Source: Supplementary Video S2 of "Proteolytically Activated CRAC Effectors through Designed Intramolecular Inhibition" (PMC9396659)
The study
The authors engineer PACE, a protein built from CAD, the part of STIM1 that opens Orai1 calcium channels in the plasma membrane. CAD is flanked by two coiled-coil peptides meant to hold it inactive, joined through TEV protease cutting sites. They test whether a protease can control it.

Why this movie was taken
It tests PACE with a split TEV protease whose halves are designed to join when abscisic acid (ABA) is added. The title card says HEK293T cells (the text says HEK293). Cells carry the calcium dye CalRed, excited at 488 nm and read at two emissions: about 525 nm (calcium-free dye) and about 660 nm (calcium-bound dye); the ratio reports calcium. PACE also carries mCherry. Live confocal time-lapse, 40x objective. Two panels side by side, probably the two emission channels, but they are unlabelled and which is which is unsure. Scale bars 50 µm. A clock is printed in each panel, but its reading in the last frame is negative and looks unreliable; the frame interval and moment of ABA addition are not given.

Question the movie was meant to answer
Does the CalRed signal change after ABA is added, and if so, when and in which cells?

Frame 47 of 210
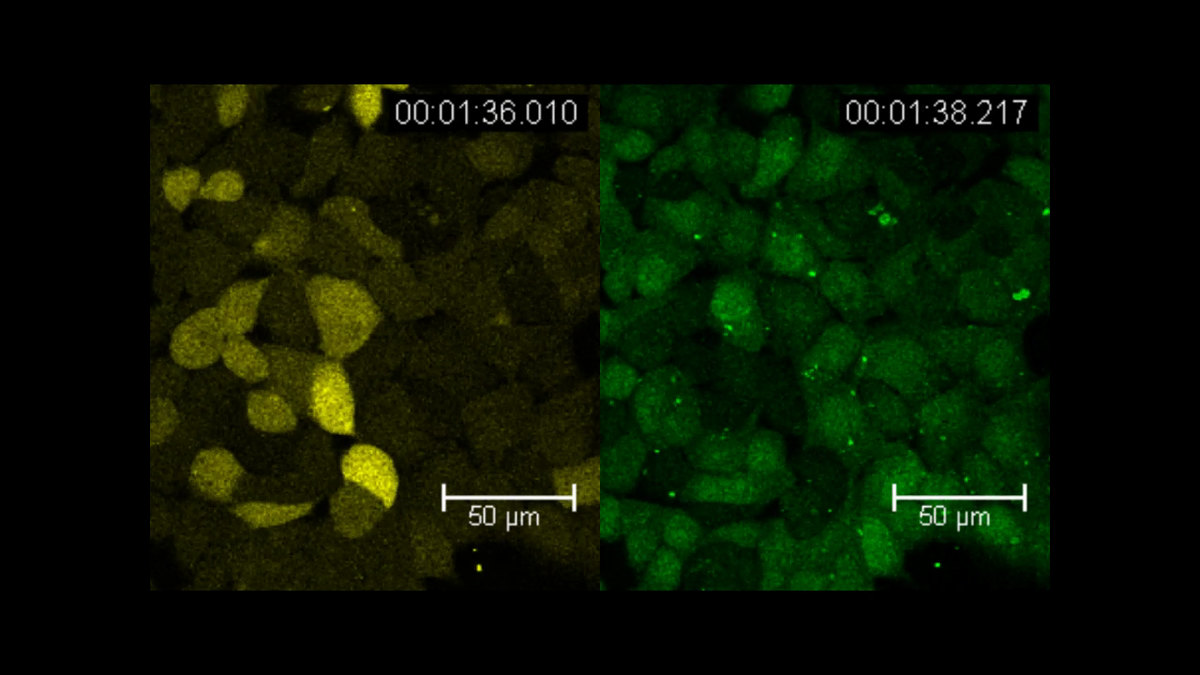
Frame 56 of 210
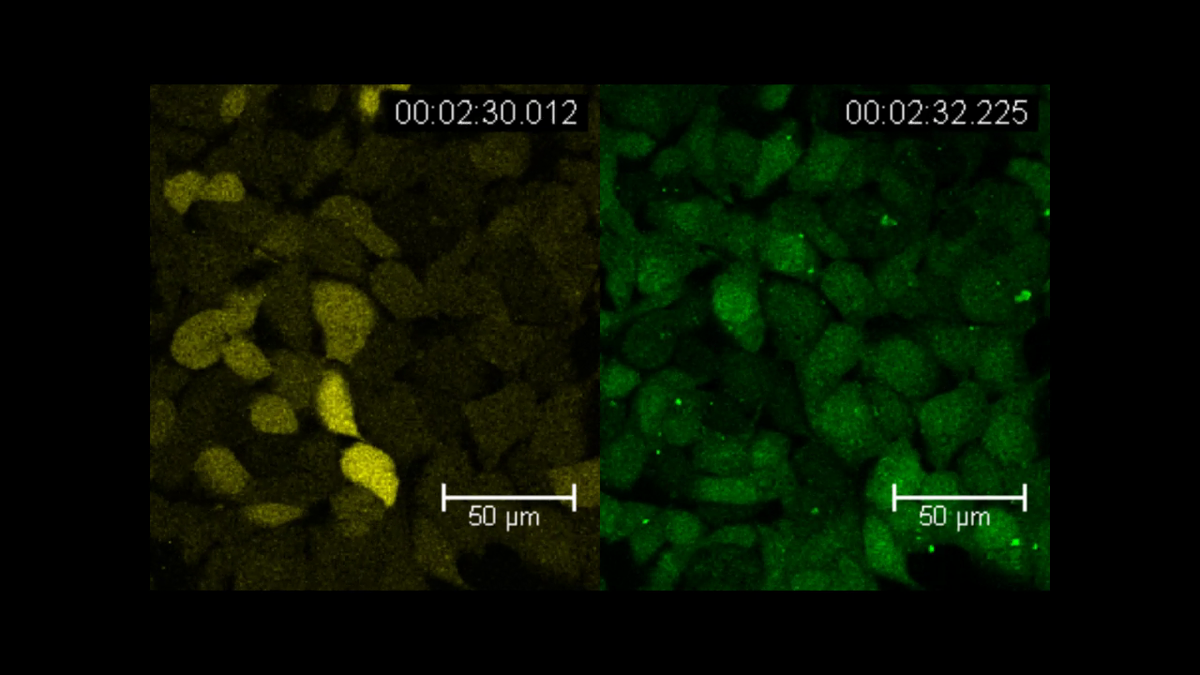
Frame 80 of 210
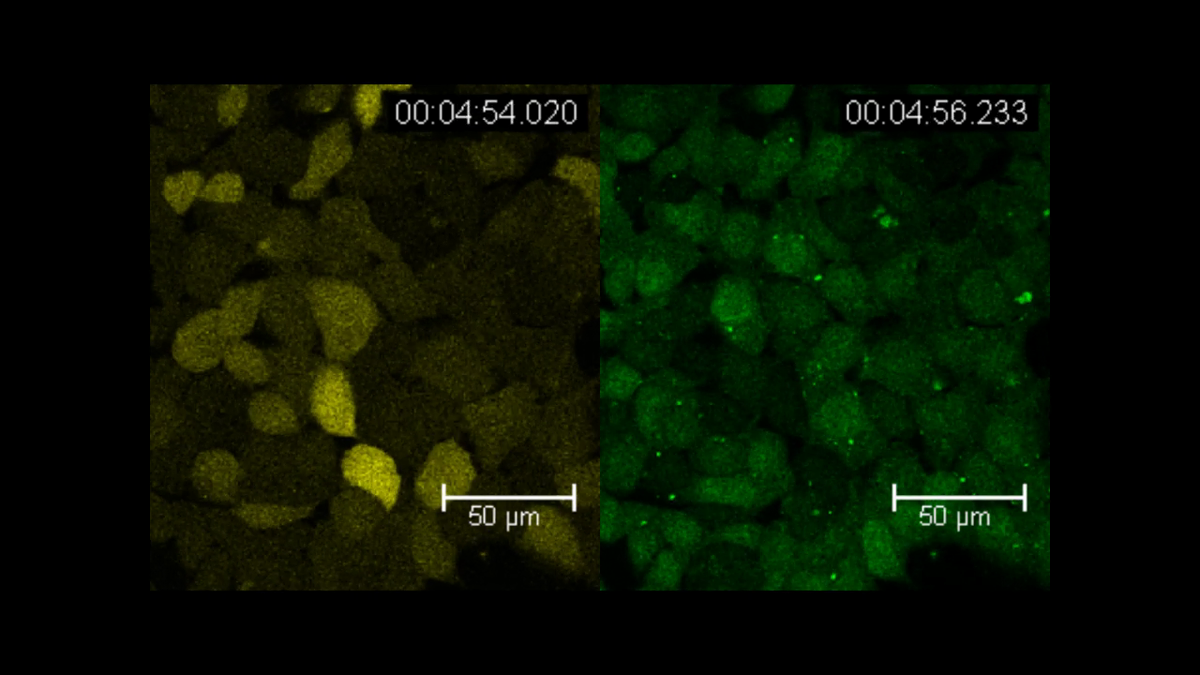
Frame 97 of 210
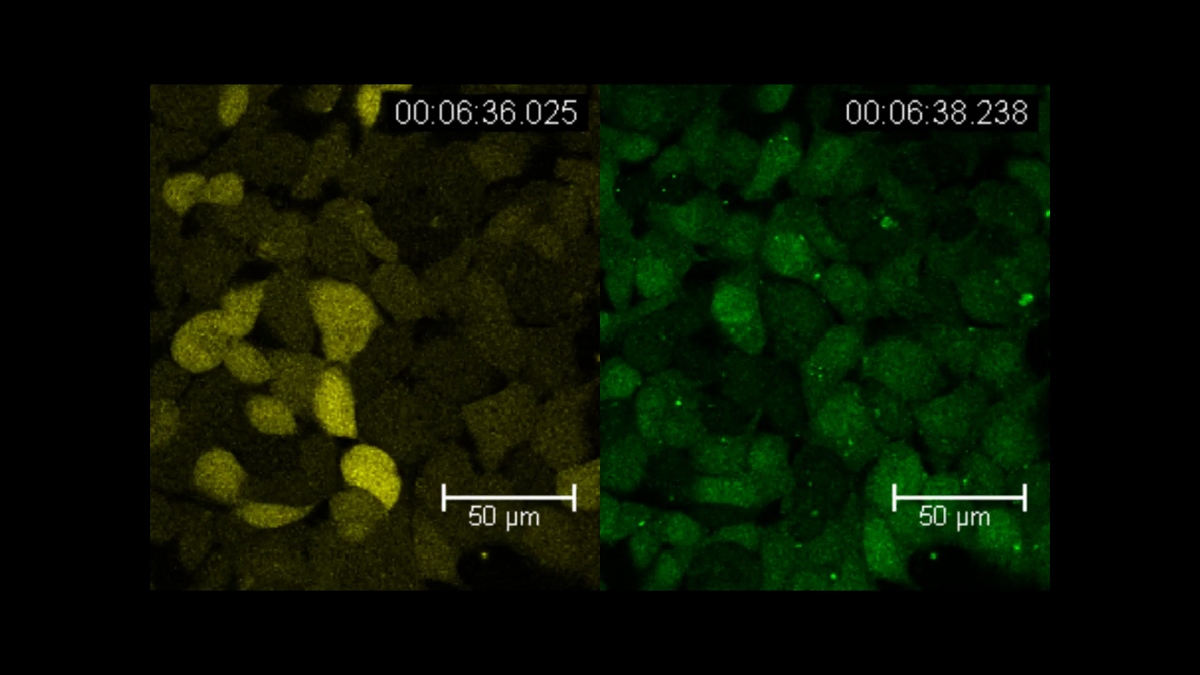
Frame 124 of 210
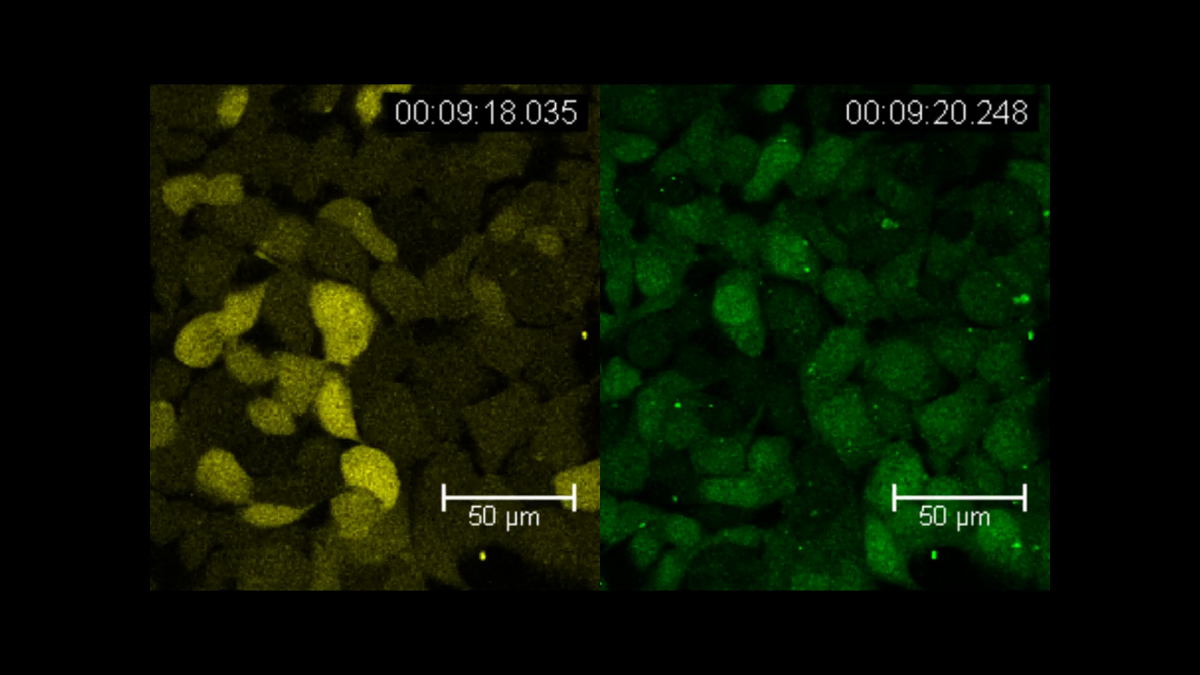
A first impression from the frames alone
Single, clustered calcium spikes in cells outside the PACE-like population. Seen: calcium-bound CalRed jumps within about 6 to 18 s while calcium-free CalRed falls, so these are real calcium transients. They fall within about 80 s (4:00 to 5:20), last from under half a minute to about two minutes, and no comparable burst was noted before or after. Their order is scattered, not a travelling front. Established: HEK293 cells release ER calcium in response to purinergic and other Gq inputs. Inference: a short-lived shared stimulus, such as ATP released by fluid handling or by stressed or calcium-loading neighbours, fits better than CAD opening Orai1. A side effect of this kind could be miscounted as actuator response in field averages.

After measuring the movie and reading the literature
Ten cells spike as whole field's calcium rises
In one movie, about three to four minutes after the drug was apparently added, 10 of 61 measured cells, none of them among the 13 that look most like carriers of the engineered protein, each gave one brief calcium spike within about a minute, just as calcium began a lasting rise in most of the field; the cause was not tested.

The causal test is missing: this movie has no separate mCherry image and no blocker, vehicle or untransfected dish. What follows is one movie and one culture.

The first reader saw something real. Of 61 measured cells, 10 fire a single calcium spike with onset in frames 69-80, 9 of them in 72-80. Calcium-bound signal jumps as calcium-free signal falls, so focus cannot make it; position and sharpness are steady. Such clustering never arose in 20,000 random placements, and it survives every threshold from 11 of 16 transients to 2 of 2. None of the 10 spikers is among the 13 high-ratio, PACE-like cells.

The still frames hid a larger change. After the disturbance at frames 44-45, presumably ABA addition, the median ratio sinks from 0.63 to about 0.54, then climbs to 0.74 during the burst and stays up. The ratio rises in 55 of 61 cells, including 37 of 40 low-ratio ones; by a stricter two-channel test in 45 of 61. A trigger shared by cells of differing PACE level therefore fits best, in line with the reader's inference.

Several measurements go against parts of that inference. The rise persists, so the stimulus need not be short-lived. Spikes come 145-215 s after the disturbance, whereas the paper's control shows a handling-type spike within about 30 s. Low-ratio cells rise slightly before high-ratio cells (69 versus 73, p 0.034) and spikers are not closer to them, against calcium-loaded neighbours as the source. Spikers' resting yellow ranges widely, so weak PACE expression cannot be excluded. ATP is not measured at all.

The rapamycin movie does not repeat the burst: 1 transient in 62 cells at the same threshold. It does show a later rise in 45 of 53 low-ratio cells, with four weak events at the loosest threshold during it, so the field-wide rise is not peculiar to ABA.

The paper's text omits the burst and plots only mCherry-positive regions. Its Fig. 3D holds two brief spots at about 205 and 224 s, matching the burst on either plausible alignment, and the same dip and rebound. If these are the same spikes, either bystander-like events entered the data or those cells did carry PACE. Fig. S6 shows almost no long-term reporter signal from ABA without PACE, so a lasting ABA effect alone is unlikely to explain the paper's reporter result; a brief spike might not register there.

Clustered spikes and purinergic bystander signalling are known kinds (a check, abstract only). The practical point is that the onset of the reported response coincides with a rise in cells showing little sign of PACE.

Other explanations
1. PACE/CAD opening Orai1 in dim PACE cells (about 20%). For: timing near the reported onset; two brief spots in Fig. 3D lie in ROIs the authors called mCherry-positive; spikers' yellow is not uniformly low. Against: brief single spikes, unlike the sustained rise to about 2.3 times in several high-ratio cells; 37 of 40 low-ratio cells rise too.
2. Immediate handling response (about 5-10%). For: Fig. S5B control has a brief spike in several ROIs within about 30 s. Against: the delay here. Slow mixing of an unmixed bolus would rescue it; no disturbance is visible at 60-85.
The next two sit inside the shared-trigger reading:
3. PACE-like cells release ATP to neighbours. Against: low-ratio cells rise first (69 versus 73); spikers are not nearer to high-ratio cells, median 103 px versus 67 px for other low cells, p 0.10, the wrong direction.
4. ABA or its DMSO acting on native targets. Against: the rapamycin movie, without ABA, also shows a delayed rise, peaking later, in low-ratio cells (45 of 53 by a check's measure; 0.44 to 0.86), though overall intensity falls there; Fig. S6D,F shows almost no reporter signal with ABA and no PACE, although brief calcium might not drive it.
5. Constant-rate spontaneous firing (<3%): clustering.
6. Focus, drift, splice (<3%): a check.

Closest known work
Nearest opened: PMC9396659 (passages), same experiment; plots only mCherry-positive ROIs. Left as new: the count of spiking low-ratio cells and their coincidence with a field-wide rise.
PMC7854243 (opened in passages): stimulus-released ATP and calcium recorded together; recommends a vehicle addition to control for agitation. Same caution; no actuator, no three-minute delay.
PMC12341962 (opened in passages): varied calcium spikes in carbachol-stimulated STIM-knockout HEK293; deliberate agonist, oscillating.
PMC8657799 (opened in passages): spontaneous Orai1-dependent spikes in unstimulated HaCaT cells, blocked by BTP2; stochastic rather than clustered.
PMC7891116 (abstract only): infected cells signal to uninfected neighbours by purines; different trigger.
PMC4879523 (abstract only): LANCL2 as mammalian ABA receptor; no calcium burst described in its abstract.

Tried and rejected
Travelling front: none, n = 9. Focus or drift: rejected. Constant-rate firing: rejected. Paracrine from PACE-like cells: order and distance both go against it. A presumed cell-free gap proved to hold moving cell edge and was discarded. Block detections at frame 46 treated as the addition/focus step. P2Y searches for HEK293 gave no direct match.

